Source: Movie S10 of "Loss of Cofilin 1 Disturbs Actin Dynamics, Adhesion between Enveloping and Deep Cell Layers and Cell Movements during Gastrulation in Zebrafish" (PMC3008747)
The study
The authors use antisense morpholinos to knock down cofilin 1 (cfl1), an actin-regulating protein, in zebrafish embryos and test what it does in cell movements during gastrulation.

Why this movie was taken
It is one of four donor/host combinations (control or knockdown cells in control or knockdown hosts) testing whether cfl1 acts within the moving cells themselves. Donor embryos received the cfl1 morpholino tMO1 plus rhodamine-dextran, which fills the cells (red). Around the sphere stage their cells were transplanted into a host also injected with cfl1 tMO1. Host cells are unlabelled and appear dark. Only transplanted cells taking part in epiboly (the spreading of cells over the yolk) were analysed. Single-panel confocal time-lapse, stated as 10 min at 15-s intervals; the file has about 61 distinct images, so the interval is uncertain. No clock is printed. Scale bar 25 µm. Embryo orientation in the frame is not stated.

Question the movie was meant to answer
What shapes and surface protrusions do cfl1 knockdown cells show, and how do they move, in a host that is also knocked down?

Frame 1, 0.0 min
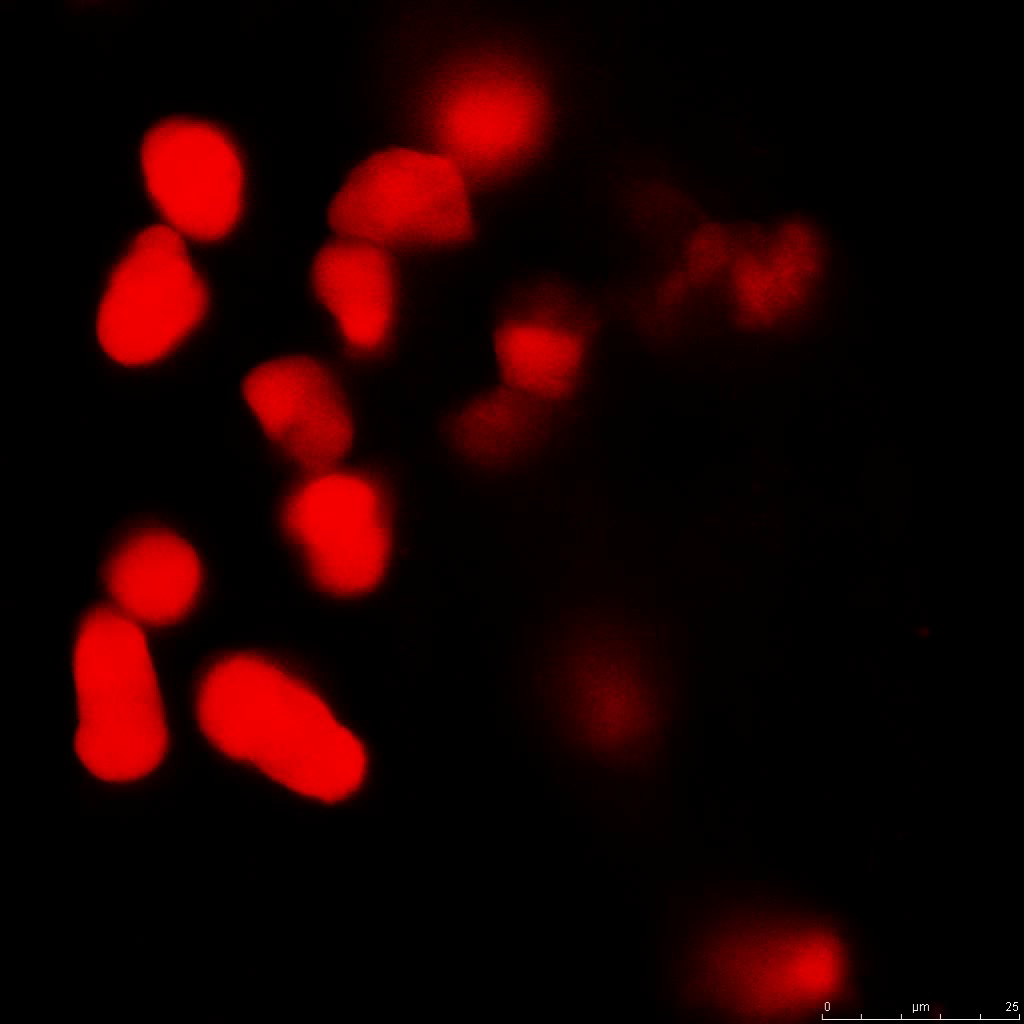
These are deep cells of a gastrulating zebrafish embryo, which normally crawl between one another as the blastoderm spreads over the yolk. Their shape depends on a cortex of actin and myosin beneath the membrane. Cofilin 1 severs and disassembles old filaments, recycling actin monomers and limiting build-up of cortical actin (in melanoma cells, together with ADF: PMC8253594), while linkers such as ezrin hold the cortex to the membrane (PMC2994655). Where that attachment fails, cytoplasmic pressure can push the membrane out as a rounded bleb; protrusions driven by actin polymerisation tend to be flatter or finer. Here both donor and host lack normal cofilin 1, so the cells cannot be rescued by healthy neighbours, and the movie tests how they deform and move.

The donor cells, filled with rhodamine-dextran, are scattered singly or in small contacting groups, presumably with unlabelled host cells in the dark gaps. Most are compact, about 10–20 µm long, with smooth outlines; the longest reaches about 24 µm. Several are not simple spheres: one carries a blunt cap facing its neighbour, and two elongated cells have a slight waist and a rounded end. These lobes could be blebs, but one frame cannot separate them from squeezing between host cells or from early division. No thin filopodia are evident, though cytoplasmic dextran would show them poorly. Fainter cells probably lie outside the focal plane.

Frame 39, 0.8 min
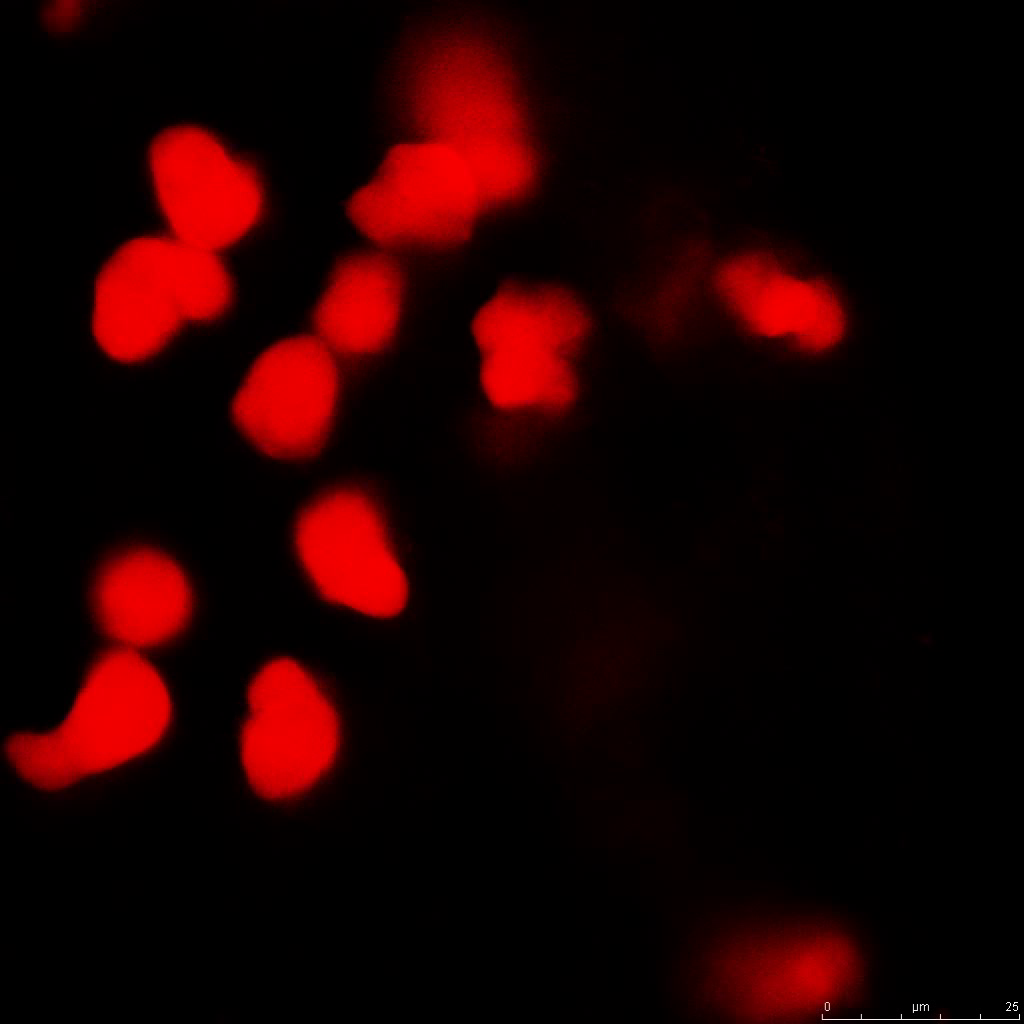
The knockdown cells are blebbing vigorously, pushing out and reabsorbing large rounded lobes within tens of seconds. The waisted cell nearest the lower pair draws its lobe back into a nearly round body, then raises a new one on a different side. That rules out the early division I had allowed for; its waist was the neck of a protrusion. A cell above it pushes out a smooth, finger-like lobe about 6 µm long, largely between two successive frames, and the lobe then broadens as cytoplasm probably flows in.

This speed and roundness suggest pressure-driven expansion where membrane has come away from the cortex, followed by cortex re-forming and contracting. Poor filament turnover could weaken that attachment, but actin is unlabelled and there is no control here. The lower-left cell differs, steadily extending a tapering arm about 9 µm, perhaps squeezed between host cells.

Lobes emerge on different sides and most cell bodies barely advance, so protrusion is not yet producing sustained migration. The round cell stays quiet.

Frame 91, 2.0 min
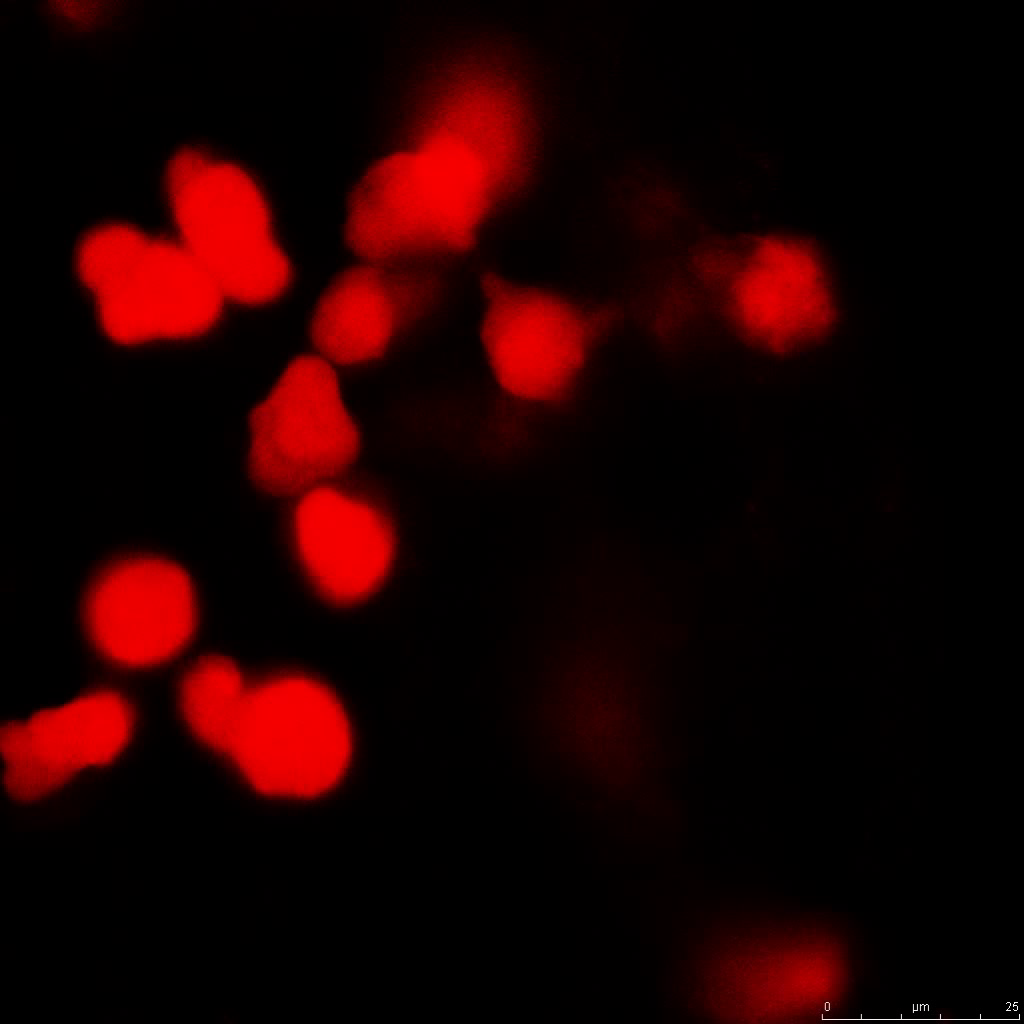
The knockdown cells keep blebbing in changing directions, still without clear lasting advance. The lower-left cell comes closest: its arm thickens while its rear shrinks and draws forward about 5 µm, separating from the quiet round cell. Contents may be flowing into the arm as the rear contracts. But the arm runs past the edge of the field, and the visible profile falls by about a quarter from 1.3 min, so the cell may instead be slipping out of the focal plane.

Its neighbour across the gap shows the more common pattern. It absorbs its lobe, swells into a smooth body, then pushes out a large necked bleb on another side within about one frame interval. That bleb lengthens without the body following. The paired cells at upper left also raise new lobes while staying in contact, so blebbing does not break that adhesion.

The lobed cell nearer the centre extends a thin, tapering process toward a neighbour, then largely withdraws it and rounds up. It could be an actin-based protrusion or a membrane tether pulled out from a contact. Bleb-like lobes are therefore not the only protrusions these cells make.

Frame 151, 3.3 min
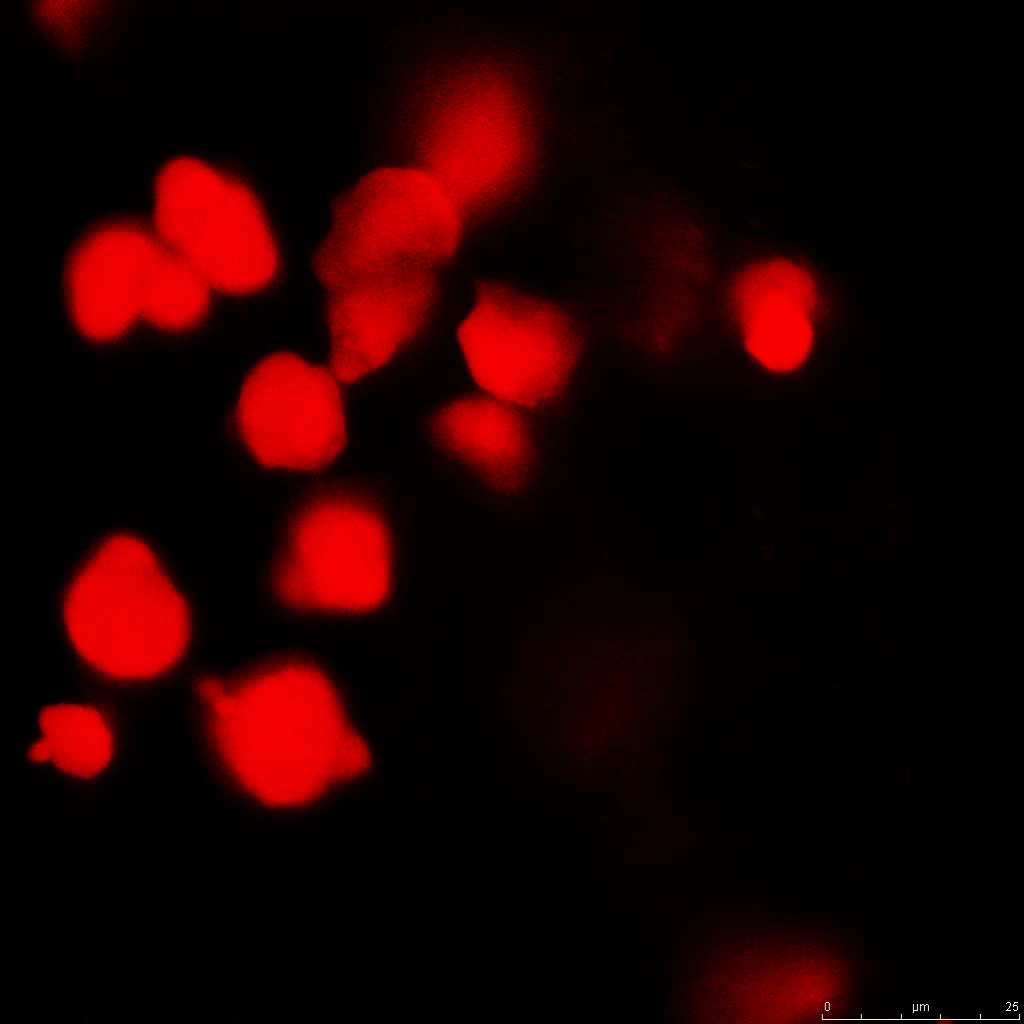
The knockdown cells keep cycling through blebs, and even the round cell I had called quiet now takes part. Its profile grows by nearly half, then it raises a broad, blunt cap within one or two frame intervals. It may have swelled or risen into focus, so its earlier calm could partly reflect a slice near its pole. Below it, the large necked bleb drains into a narrow stalk over about a minute while the body fills out, then a small lobe bursts out on the opposite side. Fast outgrowth and slower withdrawal fit pressure-driven expansion followed by contraction of a rebuilt cortex.

Nearer the centre, a cell raises a side lobe that shifts along its margin before merging into a rounded body. Isolated control prechordal plate cells do something similar, their blebs circling the cell as cortex reassembles asymmetrically at the bleb neck (PMC2994655); without an actin marker, that is only a guess here.

The lower-left cell's arm pulls back and its profile shrinks from both ends to about 9 µm plus a small bud, so it is probably leaving the focal plane, and its forward shift did not last. A second donor becomes sharp beneath the central-right cell within about 20 s, probably by moving or bulging into focus. The upper-left pair reshapes but stays in contact.

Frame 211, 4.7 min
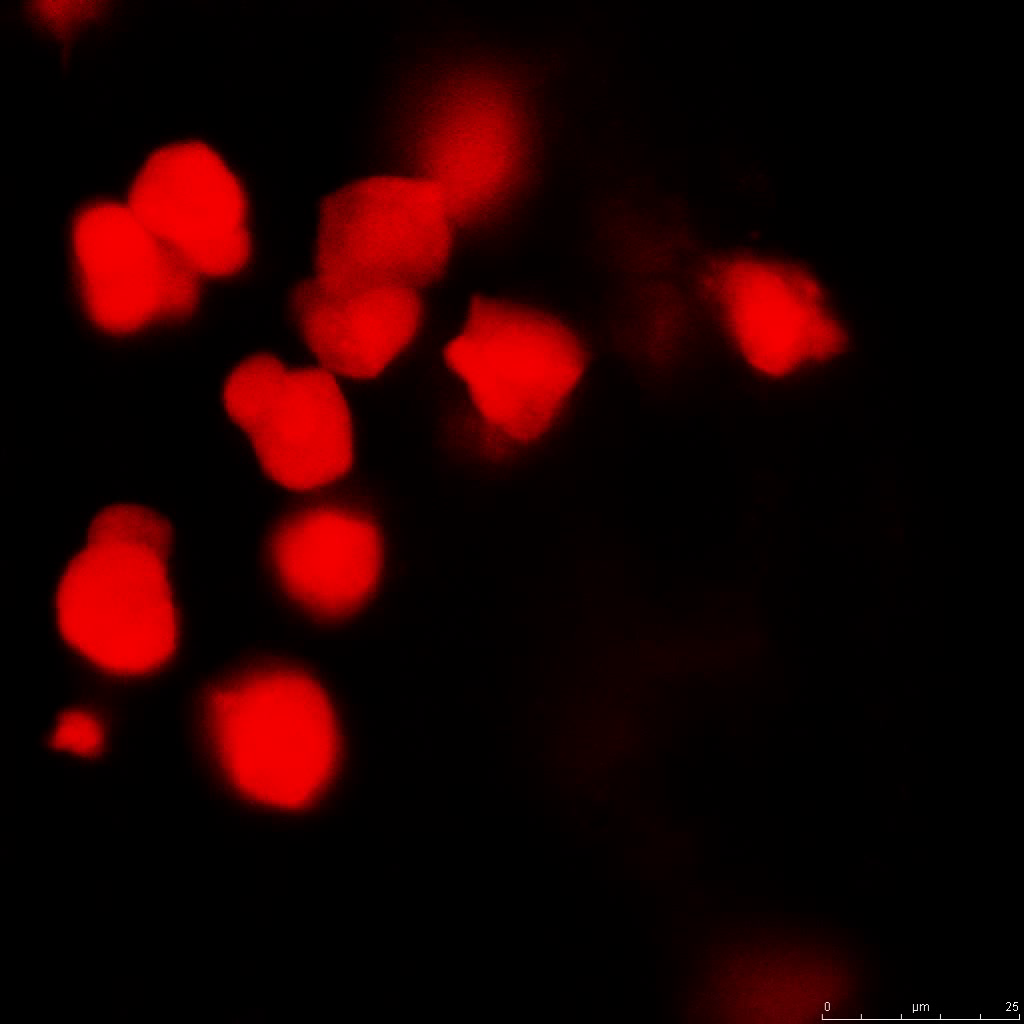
The knockdown cells still bleb in shifting directions, but one cell now moves by pouring itself into its bleb. In the upper-left pair, the right-hand cell raises a lobe at the end away from its rear; over about a minute the lobe swells to become the main body while the rear shrinks to a remnant. The cell shifts about 4–5 µm without losing its partner. Rear contraction probably drives cytoplasm forward, so blebs here can sometimes carry the cell.

Elsewhere, direction is not maintained. The formerly quiet cell's cap travels around its margin and is absorbed, then a new cap bursts out within one frame interval. A central cell draws in a pointed process and throws out a round bleb on the opposite side, perhaps because the rebuilt cortex raises pressure against a weaker site.

The isolated cell at far right becomes ragged, with several small protrusions at once. The lower-left cell's profile shrinks further, which favours departure from the focal plane.

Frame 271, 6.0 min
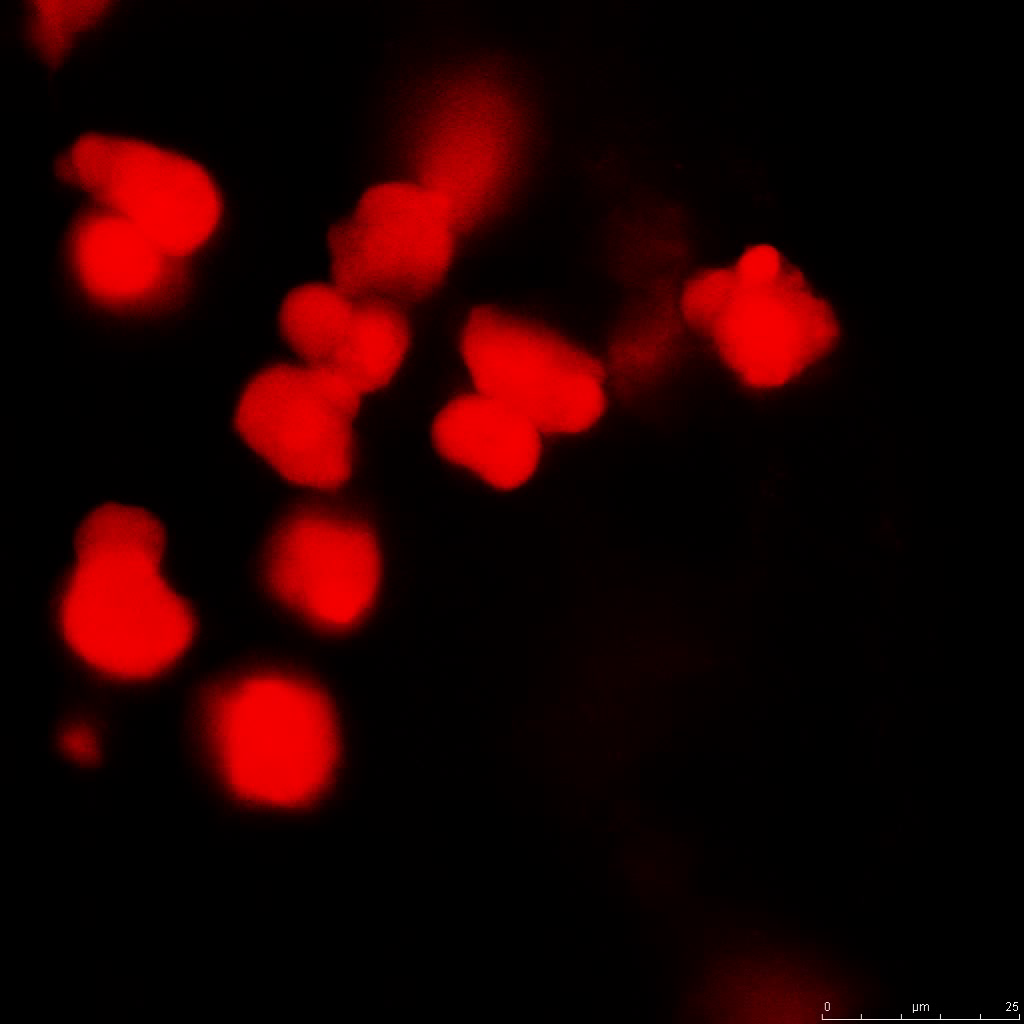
The knockdown cells keep blebbing, and the one that poured into its bleb now keeps its direction, bending around its partner. The upper-left cell absorbs its rear remnant while a new lobe grows from the opposite end over about a minute, curving across the partner as the main body follows by about 4 µm. Continued contact may provide traction or simply guide its path.

Other cells spend their blebs locally. The left-hand capped cell absorbs its cap, raises a side lobe, then bursts out a new cap near the old site between successive frames, so that patch may remain weakly attached to the cortex. The ragged far-right cell now carries several rounded blebs at once, suggesting weak attachment at several sites rather than one defined front. A small central cell throws out a round lobe about 8 µm across within about 20–30 s, becoming two-lobed.

The central-right cell pushes out a small, narrow-necked bleb, which broadens into the body. Beneath it, a small bright bud appears and grows to roughly 14 µm in about 40 s. It lies where a separate donor had stood in focus before being overlapped, so it is probably that cell bulging or moving back into the focal plane, not a bleb of its neighbour.

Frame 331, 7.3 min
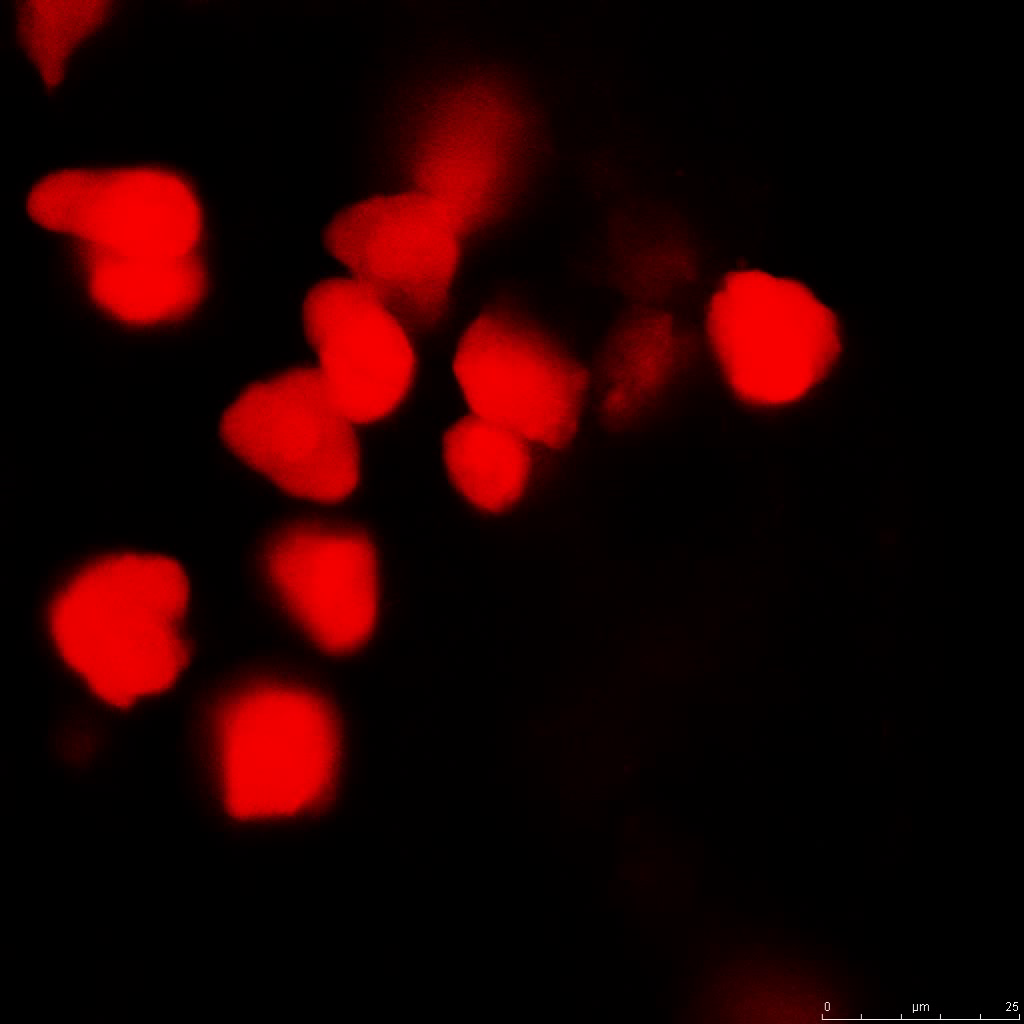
The knockdown cells still turn blebs into short moves, and one holds its course longer than the rest. In the upper-left pair, the lower cell now does the pouring: a lobe appears beside it, swells over about half a minute and becomes part of a body shifted roughly 4–5 µm, still touching its partner. Faint signal lay there earlier, so part of this lobe may have come into focus. The upper cell's curved leading lobe stretches into a smooth finger about 10 µm long by 6.5 min, while the body creeps the same way by only about 3 µm. The protrusion is outrunning its cell body, perhaps because the rear contracts too weakly or the partner holds it back.

The far-right cell absorbs its blebs, the last prominent one between successive frames, and becomes compact with a finely uneven margin. Its cortex can evidently still contract and clear many weak sites. The central two-lobed cell widens its neck into one oval body, which supports a single cell with a large bleb. The left-hand cell loses its cap while new lobes erupt below and to the side.

The cell beneath the central-right one swells further until about 6.5 min, then its profile shrinks behind a clear boundary, confirming two separate cells.

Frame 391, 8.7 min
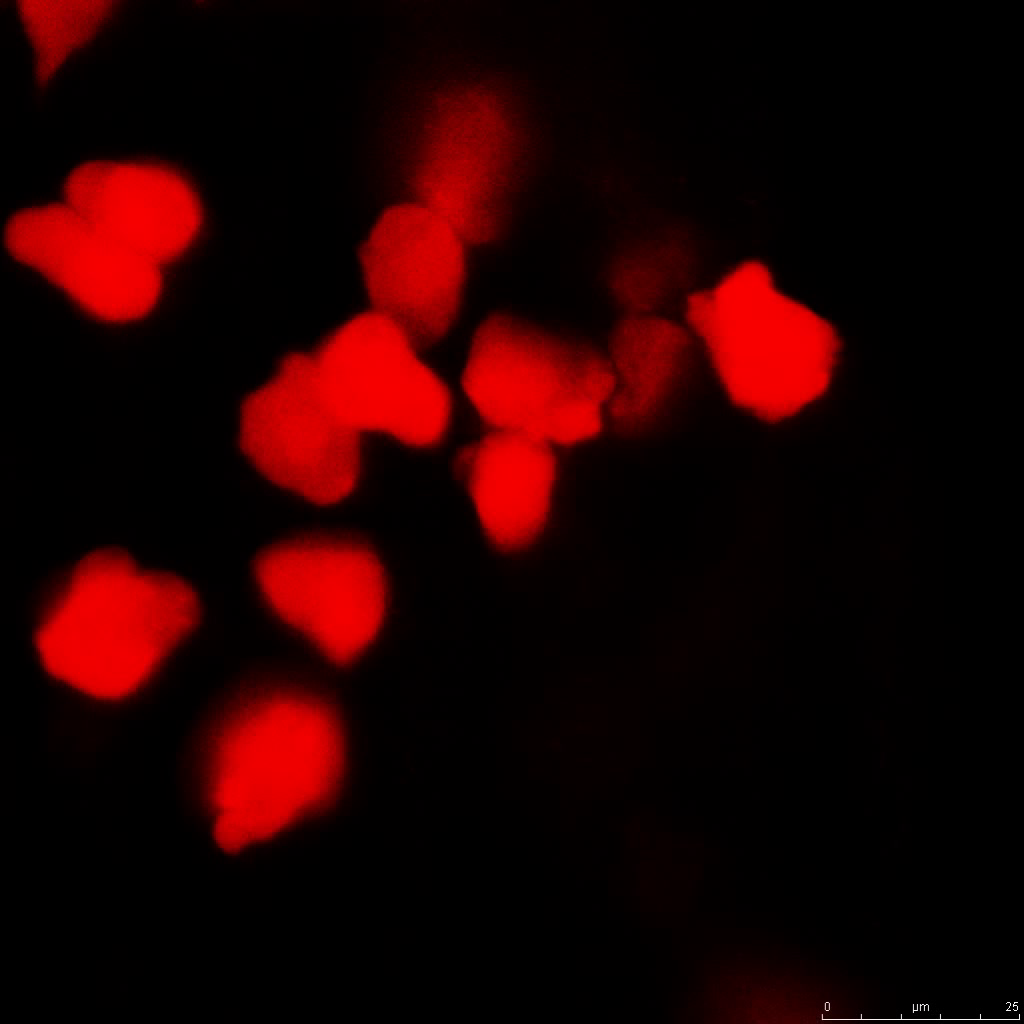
The knockdown cells continue to bleb in shifting directions, and several bodies follow their protrusions for only a few micrometres. The smaller central-right cell gives the clearest example: its compact body spreads and dims, then a brighter lobe swells away from its upper neighbour and becomes the main body, shifted about 5 µm, leaving a faint remnant. Cytoplasm has probably poured forward as the old side contracted, although tilting through the focal plane may contribute. The central oval cell shifts similarly as its rear draws in and one corner broadens into a lobe.

The left-hand cell shows how direction is lost. It absorbs its earlier lobes, throws a large one out on the lower side in about one frame interval, reabsorbs it over about half a minute, then blebs on the opposite side.

In the upper-left pair, the upper cell withdraws its finger; its partner first rounds up, then abruptly extends a broad lobe along it. The compact far-right cell blebs again, so its recovery was temporary.

